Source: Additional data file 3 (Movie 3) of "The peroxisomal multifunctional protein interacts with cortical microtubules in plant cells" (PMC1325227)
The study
The authors ask whether the peroxisomal multifunctional protein (MFP), a fatty acid β-oxidation enzyme known to bind microtubules in vitro, associates with microtubules in plant cells, and how peroxisomes behave relative to the cytoskeleton. They express GFP fusions in onion epidermal cells by particle bombardment, and use drugs that depolymerise microtubules or actin filaments.

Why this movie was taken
It is the drug-treated counterpart of movies of GFP-MFP-expressing cells. A living onion epidermal cell transiently expressing GFP fused to rice MFP was treated with oryzalin, which depolymerises microtubules (2 µM, about one hour according to the text). Single panel, greyscale epifluorescence of the cell cortex; bright signal is GFP-MFP, and the bright spots are peroxisomes. 150 frames, one every 0.2 s, about 30 s in all. No scale bar or clock is shown, and the pixel size is not given.

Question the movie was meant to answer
How do peroxisomes move, and do they pause, in a cell treated with a microtubule-depolymerising drug?

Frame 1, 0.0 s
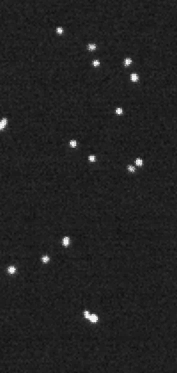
The thin layer of cytoplasm pressed between the plasma membrane and the large vacuole of an onion epidermal cell holds the peroxisomes filmed here, marked by GFP-MFP. MFP catalyses middle steps of fatty acid β-oxidation, so the fusion should be concentrated inside the peroxisomes that import it. In other plant cells, myosins haul peroxisomes along actin filaments, with fast runs broken by pauses. Cortical microtubules lie close by and could act as places where peroxisomes stop or are held, and MFP's binding to microtubules in vitro makes it a candidate link. Oryzalin binds tubulin and blocks its assembly, so dynamic microtubules shrink away while actin should remain; the test is whether peroxisomes still travel and still pause.

At this moment about sixteen peroxisomes are scattered through the cortex as discrete, compact bodies. Most are single, but a few sit in touching or close pairs, which could be chance encounters, tethering or recent division. GFP-MFP shows no filaments here, whereas in the study's untreated cells the same fusion plainly decorates a mesh of cortical microtubules. Their absence is good evidence that oryzalin has removed most of the array, although MFP could instead have left microtubules that persist. Actin is not labelled. One frame cannot show which peroxisomes are moving or held.

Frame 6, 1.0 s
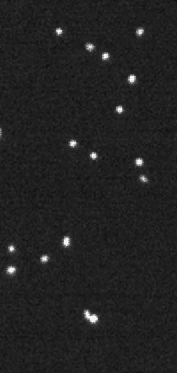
Peroxisomes still travel in the oryzalin-treated cell, but only a few at a time. One runs steadily for the whole second, leaving its neighbour behind. Two others stay almost still for about 0.4 s, then set off; one of these breaks away from its close partner, which stays put, so that pair was a passing encounter or loose association. Another enters from the side, while the peroxisome or pair at the edge slips almost out of view.

Movers head in different directions past organelles that barely shift, so bulk flow of cytoplasm is an unlikely cause. Myosin engaging separate actin tracks is the probable driver, though neither is labelled.

Most of the others only jitter or creep, and the touching pair far from the movers stays together. Rest and sudden starts therefore occur despite the drug, so intact microtubules may not be needed for pausing, provided depolymerisation was complete. Actin, ER or plasma-membrane contacts, or idle motors, could hold them. One second cannot show whether pauses are shorter or rarer than normal.

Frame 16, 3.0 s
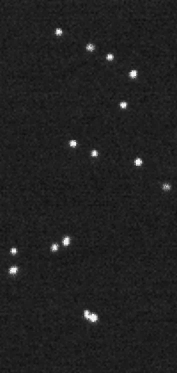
Individual peroxisomes run, stop and run again in the oryzalin-treated cell. The one already drawing away from its stationary neighbour travels until about 1.6 s, stalls with a slight wobble until about 2.4 s, then resumes in much the same direction. That fits an organelle staying close to one track, probably actin, while its myosin detaches or stalls, or a brief tether holds it. The small newcomer at the edge runs in until about 1.4 s, then steps back by about a third of its visible run and lingers, so movement is not strictly one-way; an elastic tether to the ER or a change of motor could pull it back.

Elsewhere, a slowly creeping peroxisome stalls for about a second, then jumps between 2.6 and 3.0 s to lie beside an elongated, stationary one. Whether they touch or merely sit close is unclear. Another mover leaves the field by 2.4 s on a separate path, still without carrying its neighbours.

The touching pair stays together, its longer contact favouring attachment or incomplete division over a passing encounter. Complete pauses thus occur without visible microtubule labelling, suggesting that intact microtubules are not strictly required; normal pause frequency cannot be judged here.

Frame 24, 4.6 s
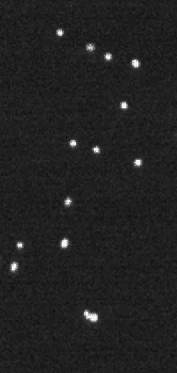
Close approach to another peroxisome did not hold the mover that had just jumped beside the elongated one. It draws nearest at about 3.2 s, then passes and travels on at a fairly even pace along a gently bending path until 4.6 s, while the elongated one shifts only slightly. Their meeting was therefore a passing encounter, not a lasting tether. A sustained run with no matching movement of its neighbours fits myosin pulling along actin, and shows that long-range transport persists under oryzalin.

Near the opposite end, a peroxisome that barely moves until about 4.0 s sets off by 4.4 s, repeating the rest-then-run pattern. Perhaps its motors engage or a tether releases; the movie cannot separate these. Another leaves the field, and a small one creeps away from the edge.

Most others stay near their places and the touching pair remains together, so whatever restrains them probably does not depend wholly on intact microtubules.

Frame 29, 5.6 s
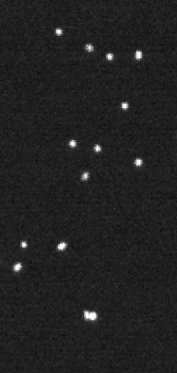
The long-distance traveller, most likely the peroxisome that passed the elongated one, slows briefly after 4.6 s. It then runs on from 4.8 to 5.6 s along a nearly straight course toward a group of near-stationary peroxisomes. A short hesitation with direction largely kept fits myosin stalling or briefly letting go on one actin track, again despite oryzalin.

Near the opposite end, a peroxisome holds almost still until about 5.2 s, then starts moving, fastest in the last 0.2 s. Its neighbours do not follow, so release or motor engagement is probably local to that organelle.

The elongated peroxisome turns its long axis while barely advancing, and the touching pair swivels without separating, so restraint permits rotation. Two peroxisomes beside the edge creep together in parallel, perhaps carried by shared ER or local cytoplasmic drift, while the elongated one edges the opposite way; slow motion here need not be motor-driven.

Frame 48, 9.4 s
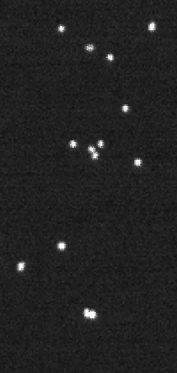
Two peroxisomes use nearly the same route in succession, the best sign so far of a fixed track persisting under oryzalin. The small peroxisome near the edge creeps until about 5.8 s, speeds up past the elongated one, then runs at a fairly even pace, along much of the way within half a peroxisome's width of the first traveller's path. By 9.4 s it lies close beside that traveller. Myosin on a shared actin filament or bundle is the likely basis. Its former companion at the edge barely moves, so their parallel creep was not a lasting link.

The first traveller runs until about 6.0 s, slows abruptly and hardly advances while the second runs up behind it. The peroxisome that set off at the opposite end also stops by 6.8 s and stays nearly still. These stops last over two seconds, so sustained pausing probably does not need intact microtubules. A filament end or crossing, or an ER contact, might cause them. Whether the newcomer also stops is not yet clear. The touching pair remains together.

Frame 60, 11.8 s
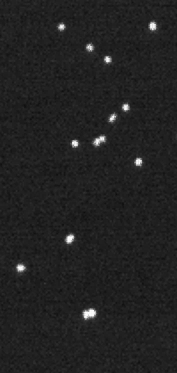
Three peroxisomes gather into a short chain, and then one leaves, so crowding does not trap peroxisomes in this oryzalin-treated cell. The small newcomer does not stop behind the first traveller: between 9.4 and 10.2 s it swings round it and slots into the gap before a third peroxisome, while the first traveller barely moves. The trio then creeps in near contact until about 11.0 s. The organelle at the chain's leading end speeds away by 11.4 s and runs faster still toward an almost stationary peroxisome. Its two companions only creep the same way, which argues against a firm link among all three. Myosin engaging actin probably drives the departure; the creeping could be weak motor pulling or drift of shared ER or cytoplasm.

The elongated peroxisome, held near its place until now, turns almost on the spot until about 10.6 s, creeps, and is running by 11.8 s with its long axis swung into line with its path. Loose restraint can therefore give way to transport. The long-lived touching pair still wobbles without separating. Rest and restart thus continue where GFP-MFP shows no microtubules, though the movie does not show actin.

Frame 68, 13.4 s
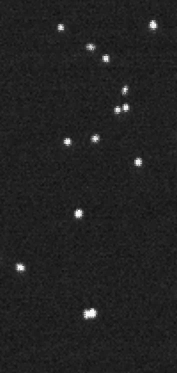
Another peroxisome takes a route already used by its predecessor, strengthening the case for a shared track that survives oryzalin. The chain's first departer slows at about 12.4 to 12.6 s while touching the near-stationary organelle, then slips around it, turns and runs on. Its neighbour barely shifts, and in this case contact causes only a brief delay; the turn could mark a curved or crossing actin filament. The chain's middle member, the small newcomer, creeps until about 12.4 s, then accelerates along nearly the first one's path and is close to the same stationary organelle by 13.4 s. The third, the earlier long-distance traveller, stays near its place, so the chain broke up one organelle at a time, as expected if motors engage individually.

Nearby, a peroxisome that had held its place for about 13 s sets off the opposite way by 13.2 s, which argues against common flow. The elongated peroxisome keeps advancing, surges after 12.8 s to several times its own length from its old position, then hardly moves in the last 0.2 s, too briefly to call a sustained pause. The touching pair stays together.

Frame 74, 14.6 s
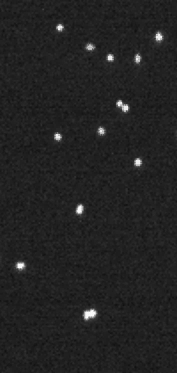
Contact with the near-stationary peroxisome now holds the second chain member, which the first had slipped past after a brief delay. It closes the gap by 13.6 s, rolls partly around the other by 14.0 s, then stays against it to 14.6 s, so the same encounter can delay one organelle briefly and stop another for longer. This could be steric blocking, a membrane tether or a local loss of motor engagement; intact microtubules may not be needed. The leader keeps running, and the third member creeps toward the pair after about 14.0 s, further suggesting a shared track, probably actin.

The peroxisome that left in the opposite direction runs until 13.8 s, stalls for about 0.4 s, then creeps on. Near the leader, another barely moves until 14.2 s, then sets off roughly against the leader's direction. The elongated one has stopped after its run and only creeps. Such separate stops and starts again suggest myosin engaging organelle by organelle rather than bulk flow. The long-lived touching pair only rocks.

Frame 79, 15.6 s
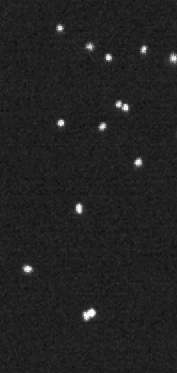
The leading peroxisome stops in open cytoplasm, so pausing under oryzalin does not need contact with another peroxisome. It covers most of its distance by 14.8 s, slows, then stays nearly still from 15.0 s. Meanwhile the one moving roughly the opposite way passes it without touching, slowing at 14.8 to 15.2 s but then speeding up to the edge of the view. Opposite runs so close together suggest separate actin tracks of opposite polarity, since plant myosins in other studies move toward the barbed end; an actin crossing or ER contact might hold the leader.

To the side of the stalled pair, a peroxisome runs fairly evenly but turns sharply at 15.0 s, as if following a bent filament or switching tracks. The second chain member stays against its neighbour, now about two seconds in all. The third hardly moves until 15.4 s, then steps toward them. Farther off, another resumes in the last 0.2 s after little motion. These independent restarts still favour local motor engagement or release. The long-lived pair only rocks.

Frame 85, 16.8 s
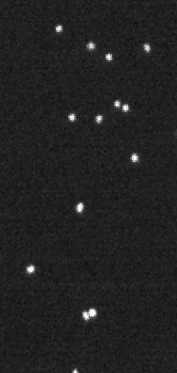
Two peroxisomes advance and then step backward, so movement in the oryzalin-treated cell is not always one-way along a track. The one nearest the long-lived pair lunges until 16.0 s, then comes back, fastest in the first 0.2 s and ever more slowly by 16.8 s, recovering about a third of its lunge. A recoil that slows like this fits a stretched tether relaxing once myosin lets go. Another, beside the stalled pair, runs steadily and turns by 16.4 s, then jumps back in the last 0.2 s. In Arabidopsis, peroxisomes shuttle to and fro beside short ER tubules that extend and retract [PMC3721060]; a flexing actin filament or a switch to an opposing track would also fit.

The second chain member stays beside its neighbour, now about three seconds in all, but a slight gap opens after 16.2 s, suggesting loosening contact. The leader only creeps, extending its pause to nearly two seconds, while the peroxisome that passed it leaves the field. Another sets off slowly after about 16.2 s, having stayed within a small fraction of its own width since the start. So firm a hold, with no GFP-MFP-labelled microtubules in view, points to some other anchor, perhaps ER or plasma membrane.

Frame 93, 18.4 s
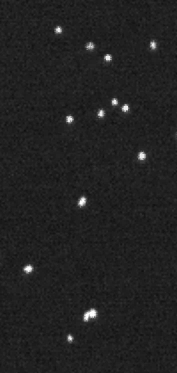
Most peroxisomes now rest or creep, while one starts a run, so the cortex of the oryzalin-treated cell mixes local restraint with active transport. A peroxisome at the field edge, beyond the long-lived touching pair, creeps until about 17.6 s, then accelerates inward, fastest in the last 0.2 s as it nears that pair. The pair only rocks, so myosin engaging actin, or a tether letting go, remains more likely than bulk flow. This gradual build-up may mean drag or a weak tether yields before a full run.

The peroxisome that had held its place for 16 s steps and turns by about 17.6 s, then barely moves in open cytoplasm. The stalled pair's gap widens slowly without a run, so their contact was not a permanent link, while another peroxisome creeps toward them. The elongated one holds almost still until about 18.0 s, then shifts. Both peroxisomes that stepped back keep drifting slowly back toward where their lunges began, as expected of stretched tethers relaxing against viscous cytoplasm, though slow ER movement could also carry them.

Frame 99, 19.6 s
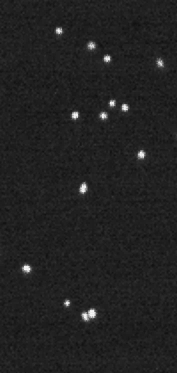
The small peroxisome that had run in from the field edge passes the long-lived touching pair without being caught, so this pair does not trap its neighbours in the oryzalin-treated cell. It runs quickly until about 19.2 s, then slows beside them with a gap still visible. The pair stays put and swivels, with a clearer notch between its members, so they still look attached but flexibly so.

The elongated peroxisome, almost at rest since its run ended at about 13.2 s, sets off again and advances by more than its own length in two slow phases around a lull, its long axis tilting back and forth. Whatever held it was reversible, as it had been before; weak or intermittent myosin pulling on actin, or drifting ER, could move it. Toward the opposite end, the chain's former leader creeps until about 18.6 s, then gains speed along a separate path. One more, beside the stalled pair, stays nearly still until about 19.2 s and steps off fastest in the last 0.2 s, starting a second lunge. Most others only creep, so release and motor engagement still look local.

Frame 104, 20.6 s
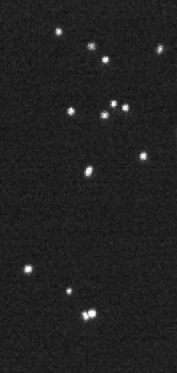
Two peroxisomes turn back on themselves under oryzalin while the elongated one speeds up, so transport and reversal happen side by side. The chain's former leader, toward the opposite end from the long-lived pair, ends its outward run at about 19.6 s and heads back along nearly the same line, fastest after 20.2 s, until it has recovered its last run. Opposing actin tracks, or an ER tubule that extends and retracts beneath it, could reverse it. Beside the trio, another finishes its second lunge by 20.2 s, then turns back along a path offset by less than a peroxisome's width. It had lunged in much the same place at about 16 s, which favours a return to one anchor over a chance change of track.

The elongated peroxisome moves slowly until about 20.2 s, then gains speed through 20.6 s, its long axis tilting into line with its path, as expected if myosin pulls it along actin.

The small peroxisome does not settle beside the pair as its slowing suggested: it runs past until 20.0 s, then stops abruptly in open cytoplasm, staying almost still for 0.6 s. No visible peroxisome blocks it, so motor detachment or an ER contact could be responsible.

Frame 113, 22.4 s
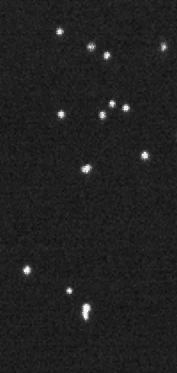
The elongated peroxisome gives back ground in the oryzalin-treated cell. It advances until about 21.2 s, stalls, then retreats over roughly three quarters of that distance by 22.4 s: a stretched ER or membrane tether may pull it, or it may have switched to an opposing actin track. Its long axis keeps turning as it returns slightly to one side of its outward path. The chain's former leader, near the far side, also runs out, stalls by about 21.6 s and reverses for the second time in two seconds, fastest at 21.8 to 22.0 s, so it is shuttling on a short route rather than travelling. The similar timing of the two reversals could be chance; nearby peroxisomes that do not follow argue against bulk flow.

In the long-lived pair, the larger member swings up to a quarter turn around the smaller after 21.8 s, without separating. This strengthens the case for a flexible physical link, perhaps incomplete division. The small peroxisome beside them remains stopped, now over two seconds in all, so long pauses persist where GFP-MFP shows no microtubules.

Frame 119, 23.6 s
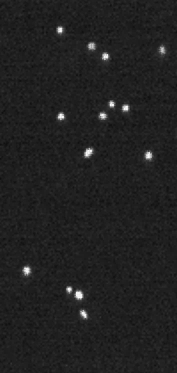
The long-lived touching pair comes apart, so whatever joined its members was reversible or has now broken in the oryzalin-treated cell. The larger member pulls clear by 22.8 to 23.0 s, moves fairly steadily until about 23.4 s, then slows beside the small peroxisome, a narrow gap still between them. The smaller member tilts but stays near its place. My earlier case for a physical link still allows final separation after division, but a released tether fits too, and no bridge is visible. The quarter turn just before may have been early pulling on the larger member, probably by myosin on actin.

The elongated peroxisome moves toward the trio until about 23.2 s, then stalls, its axis still rocking; intermittent pulling or a stretched tether remains possible. The small peroxisome has held its place since about 20.0 s, and most others only creep. Long pauses and new departures therefore coexist under the drug, without any GFP-MFP-labelled microtubules in view.

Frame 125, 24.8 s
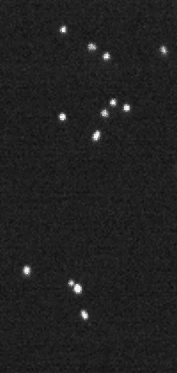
The elongated peroxisome restarts after its stall in the oryzalin-treated cell and runs toward the trio, so its earlier retreat did not end transport. It creeps until about 24.0 s, moves fastest from 24.0 to 24.6 s, then slows just short of the nearest trio member, its long axis tilting toward its line of travel. Renewed myosin pulling on actin would explain this, although repeated stalls still allow a weak tether. On its far side, another peroxisome speeds away and leaves the field by 24.8 s, blurring near the edge and probably moving deeper. The two diverge while the trio only creeps, again arguing against bulk flow.

The larger member of the former pair stays almost still beside the small peroxisome for about a second, then jumps after it in the last 0.2 s until they nearly touch. The small one had crept forward, ending its long hold. Its following could reflect a shared track or a new tether; the former partner stays put, so their separation lasts.

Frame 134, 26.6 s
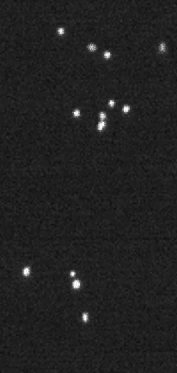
The elongated peroxisome reaches the nearest trio member in the oryzalin-treated cell, after another stall just short of it. It advances until about 25.4 s, holds nearly still until 26.0 s, then moves again and by 26.6 s appears to touch the other, which has crept toward it. This halting approach fits intermittent myosin pulling on actin, but the trio member's opposite creep could reflect a second track or shared ER. Whether the contact will hold is not yet clear.

To one side of the trio, the peroxisome that has lunged twice before creeps until about 26.2 s, then suddenly runs toward the group, bending along nearly its second lunge's path, while most neighbours barely shift. Its onset again points to local motor engagement or release, and its repeated route to a lasting track or anchor.

The former pair's larger member and the small peroxisome advance together until about 25.2 s, then hold. Their spacing fluctuates and is wider by 26.6 s, so a rigid link is unlikely. The former partner stays behind. Rest and restart persist.

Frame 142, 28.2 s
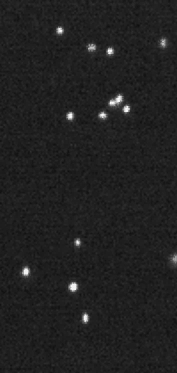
Contact does not hold the elongated peroxisome in the oryzalin-treated cell. It presses against the first trio member at 26.8 s, passes it by 27.2 s, and stops touching the second until about 27.6 s. By 28.0 s it appears to have rolled around that nearly stationary organelle, and at 28.2 s it lies on the far side, still touching. Overlap makes an exchange of identities possible. Its onward travel fits myosin pulling along actin, with steric hindrance or a brief tether causing the delay.

The small peroxisome holds until about 26.8 s, then runs away from the former pair's larger member, slows from 27.6 to 28.0 s and restarts. The larger one edges the other way, so their joint advance did not reflect a lasting link.

Beside the trio, the recent runner turns back after 27.0 s near the point where its second lunge ended, and drifts back toward its starting place. This third out-and-back trip makes a fixed elastic anchor, such as an ER tubule that extends and retracts, more likely than chance track changes. A blurred peroxisome, probably deeper, enters by 28.0 s.

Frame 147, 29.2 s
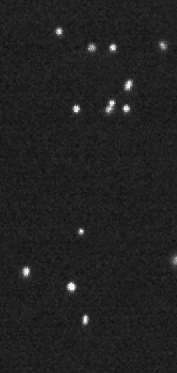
Contact proves temporary for the elongated peroxisome in the oryzalin-treated cell. It separates from the second trio member by 28.4 s, runs clear until about 28.6 to 28.8 s, then slows. Its way out lies within about half a peroxisome's width of the route the chain's former leader took some 15 s earlier, so the same track probably persists. The member left behind stays compact and nearly still, making an exchange of identities during their overlap less likely.

The first trio member holds until about 28.8 s, then moves to touch that stationary one by 29.2 s. The lunging peroxisome beside the group starts at about the same moment, in a similar direction and over a similar distance, while two trio members stay put. A shifting actin bundle or shared ER could carry both, but no trio member followed its lunges at about 20 and 27 s, so chance is at least as likely.

Farther off, another peroxisome advances until 28.8 s, then retreats about halfway, consistent with a tether or track switch. The small one travels on unevenly. Movement, pausing and reversal persist.

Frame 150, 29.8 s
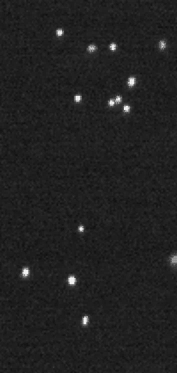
The first trio member's contact with its stationary neighbour turns out to be another brief hold in the oryzalin-treated cell. One of the touching two emerges on the far side by 29.6 s, and a narrow gap opens by 29.8 s. The simplest reading is that the arrival rolled around its neighbour, but both may have shifted along one path, because they overlap at 29.4 s. Meanwhile the lunging peroxisome beside the group simply continues the run begun at 28.8 s, at an even pace and beyond the point where two earlier lunges turned back, while the third member holds still. Because it neither stopped nor restarted with its neighbour, it adds nothing to the case for a shared moving bundle; separate myosin-driven runs suffice.

The elongated peroxisome slows to a near halt by 29.6 s in open cytoplasm. Farther off, the former pair's larger member moves steadily after the creeping small one, leaving its old partner behind.

As the movie ends, runs, pauses and restarts all continue and GFP-MFP still outlines no filaments, so neither movement nor pausing seems to require intact microtubules. Whether pauses are rarer or shorter than normal takes comparison across many cells.

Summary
In onion cortical cytoplasm, peroxisomes alternate between restraint and transport, probably by myosin on actin, as in other plant cells. Under oryzalin, GFP-MFP marks discrete peroxisomes and no filaments, although the same fusion outlines cortical microtubules in the study's untreated cells. From the first second, individuals start, stop and move in different directions while neighbours stay put, which argues against bulk flow. One travels far between about 2.6 and 6.0 s, and a second follows nearly the same route by 9.4 s, suggesting a lasting track. A cluster gathers by 10.2 s and disperses one member at a time from 11.0 s. Several peroxisomes step back or shuttle, from 1.4 s onward. A touching pair holds for about 22 s, then separates. The elongated peroxisome, held for about 11 s, runs until 13.2 s, rests until about 18.0 s, advances with one retreat at 21.6 to 22.4 s, passes through a group at 26.6 to 28.4 s and nearly halts by 29.6 s. A few others hold nearly the same place throughout.

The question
Peroxisomes in this treated cell move in irregular runs and do pause. Stops range from about 0.4 s (14 s) to over 2 s (6.8 to 9.4 s; 20.0 to 22.4 s), and one peroxisome stays within a small fraction of its width for 16 s before moving off. Pauses occur beside other peroxisomes (13.6 to 16.2 s) and in open cytoplasm (15.0 to 16.8 s). GFP-MFP serves as its own check on the drug: filaments as bright as those in the untreated movies would be obvious, and none is seen, so most microtubules have probably gone, unless MFP has merely left them. By the same rough tracking, completed pauses last a median of about 0.8 s here and 0.8 to 0.9 s in the two untreated cells, so pausing is clearly not abolished. Other work reports that plant organelles pause at microtubules but that depolymerisation does not change pause frequency [PMC3402901]. With one treated cell, small changes in pausing, or in where it happens, cannot be excluded. Nor does this cell test whether MFP links peroxisomes to microtubules.

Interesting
Repeated lunges and recoil. One peroxisome beside the group lunges out near 16, 20 and 27 s and drifts back each time, twice turning at almost the same point, then runs beyond it after 28.8 s. Another recoils after 16.0 s ever more slowly, and the chain's former leader shuttles at 18.6 to 22.4 s. The reversals are clear; the cause is uncertain. An elastic tether would fit, as would ER tubules that extend and retract, beside which Arabidopsis peroxisomes oscillate [PMC3721060]. Co-imaging ER and actin, with tracking before and after myosin inhibition, could separate these.

Late separation of a touching pair. The pair swivels, one member swings up to a quarter turn after 21.8 s, and they part by 23.0 s. This could be final division or release of a contact. I am confident they part, but not how. A membrane marker, a fission-protein label and photoactivated matrix protein would test whether they were continuous.

A route used again and again. Successive peroxisomes follow nearly one line past the near-stationary organelle: the chain's leader and the small newcomer at 11 to 13.6 s, and the elongated one leaves along the leader's continuing path after 28.2 s, about 15 s later. A persistent actin bundle is likely but unlabelled. Labelled actin, with and without oryzalin, would test whether the bundle stays fixed when microtubules are lost.

